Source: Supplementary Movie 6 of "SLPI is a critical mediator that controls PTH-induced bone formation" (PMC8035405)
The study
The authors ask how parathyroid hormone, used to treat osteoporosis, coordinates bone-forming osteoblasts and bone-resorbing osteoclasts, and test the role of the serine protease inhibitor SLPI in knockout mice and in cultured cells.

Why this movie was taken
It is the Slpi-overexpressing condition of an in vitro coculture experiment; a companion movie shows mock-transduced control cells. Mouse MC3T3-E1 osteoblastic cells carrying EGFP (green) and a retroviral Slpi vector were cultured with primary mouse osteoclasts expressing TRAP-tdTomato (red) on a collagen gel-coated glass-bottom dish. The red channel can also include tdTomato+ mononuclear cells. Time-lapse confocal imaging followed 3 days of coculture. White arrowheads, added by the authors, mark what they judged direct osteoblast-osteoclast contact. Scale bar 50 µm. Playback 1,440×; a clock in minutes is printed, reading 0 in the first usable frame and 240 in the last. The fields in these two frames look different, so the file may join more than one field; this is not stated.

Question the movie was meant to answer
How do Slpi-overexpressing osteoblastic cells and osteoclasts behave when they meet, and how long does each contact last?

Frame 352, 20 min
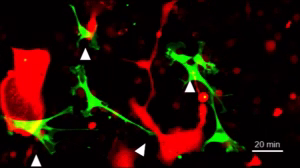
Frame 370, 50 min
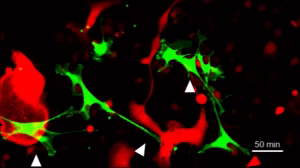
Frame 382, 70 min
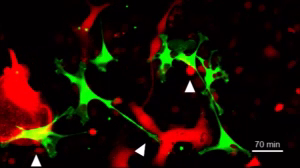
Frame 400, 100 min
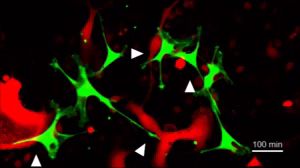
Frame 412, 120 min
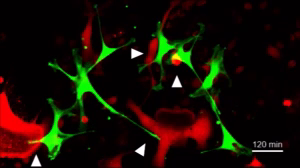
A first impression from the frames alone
The longest contact sits at a nearly fixed point in space while the osteoblast body moves away. Seen: from about 40 to 240 min the tip stays within several µm of one position. Over the whole recording the osteoblast body shifts away and the process lengthens from roughly 110 to about 190 µm, becoming thin and beaded. The osteoclast spreads and collapses, yet the part left at that point is a round knob. Inference: both cells may be anchored to the same patch of collagen, so persistence may come from matrix adhesion at a shared site rather than a strong cell-cell bond. This is a direct confound for contact duration as a readout of Slpi, and SLPI could itself act on matrix proteolysis.

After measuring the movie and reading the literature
A stretched bone cell's tip stays put
In one contact, a bone-forming cell kept the tip of a long arm at one fixed point against a bone-resorbing cell for over three hours while its body moved away, and some arms touching no such cell also stay put, so attachment to the surface underneath, and not only stickiness between the cells, may prolong a contact.

The deciding experiment is missing: collagen and adhesion proteins were not imaged and nobody cut the process. The one natural test, a moving osteoclast edge at 0-40 min, went against pure matrix anchoring, because the tip advanced about 19 µm with it.

What is seen is one contact, in the second field. The osteoblast body moves about 91 µm away and its process stretches from 109 to 203 µm, while the tip stays within a few µm from about 40 to 240 min and within one pixel from 100 min. A static speck rules out drift. The osteoclast body moves about 29 µm and its stem finally shrinks to a knob beside the unmoved tip. The osteoclast margin touching the tip is pinned too: it shifts 3-5 µm while the rest shifts 12-18 µm, and only 4-8% of the margin elsewhere is as stable. So tip and margin are held together at one site. A shared patch of matrix would do this; so would a bond between the cells with just one of them anchored.

Does a tip need an osteoclast to stay put? No, but fixity is not automatic. Of seven hand-chosen tips away from red cells that could be followed, three were fixed and four were not. One fixed tip is in the mock movie, where the cell body travelled about 45 µm meanwhile, so Slpi overexpression is not required. In the first field, one osteoclast end stayed near its place after a small gap to the osteoblast opened. I therefore favour matrix attachment as the main hold, at 55%, with a mixture of early bond and later anchoring at 25%.

The paper measures duration by overlap of binarised channels and reads it as cell-cell adhesion. Fig. 3, Supplementary Figs 7 and 8 and the passages read do not examine what holds a contact in place. Fig. 3c's mock row matches Movie 5's second field; this contact is not shown. ROCK inhibition shortened contacts, but that could act on either kind of adhesion.

Matrix-held trailing fibres are known. MC3T3-E1 protrusions were reported to collapse about 6 min after osteoclast contact, so an hours-long pinned contact is a useful contrast. What remains new is a single case in which contact duration may partly reflect release from matrix. It does not show that the published Slpi difference is confounded; that needs many contacts in both conditions, with the tip and local osteoclast edge tracked and adhesions labelled.

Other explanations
1. Mixed: a cell-cell bond forms, follows the osteoclast early, then matrix anchors the tip, 25%. For: 0-40 min following, knob stops at the tip, margin pinned only near the tip. Against: nothing excludes it.
2. Junction alone, 10%. For: continuous flush apposition. Against: bodies and stem move without moving the tip; 3 of 7 free tips are fixed too.
3. Independent anchoring with an unresolved gap, 7%. For: almost no thresholded overlap at 1.7 µm pixels. Against: early following.
4. Drift, held frames or display artefact, 3%. Against: static speck, moving neighbours, frames collapsed to 25 time points.
5. Slpi-specific matrix change: cannot tell. A fixed free tip exists in the mock movie (1), so Slpi overexpression is not required; no rate can be compared.

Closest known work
PMC9786993 (opened in part; the nearest): retraction fibres trail behind moving cells and integrin-rich sites anchor their migrasomes to matrix. Same: thin beaded process held at the substrate. Left as new: one instance where such a held tip coincides with an hours-long osteoblast-osteoclast contact.
PMC5482063 (opened in part): MC3T3-E1 protrusions collapse about 6 min after osteoclast contact. Same cell pair, opposite outcome.
PMC5775424 (opened in part): in vivo contacts and durations by colocalisation; osteoclast projections move while keeping contact. No fixed-site analysis found in the passages read.
PMC5988567 (search abstract only): neural crest cells disassemble matrix adhesions at cell-cell contacts.
PMC6759523 (search abstract only): osteoblast matrix assembly linked to motility.

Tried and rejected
Stage drift. Along-axis edge finder: failed for green in most frames from 80 to 200 min (dim beaded process) and for red after 200 min, so only 0-40 min values are used. First endpoint tracker favours fixed tips by design and gave no mock field-2 track. The second tracker used 14 hand-chosen tips besides the main one, so it is not a random sample; 2 gave no track, 2 had only 2 detections, 3 lay within 15 µm of red, leaving 7 free. It also jumps by a few µm: on the main tip it gives 7.3 µm over 0-240 min including the early movement. One tip beside a small red cell was fixed (4.6 µm) and two others near red were not (8.6, 10.8). No mock-versus-Slpi rate is claimed. Osteoclast fading was not interpreted.

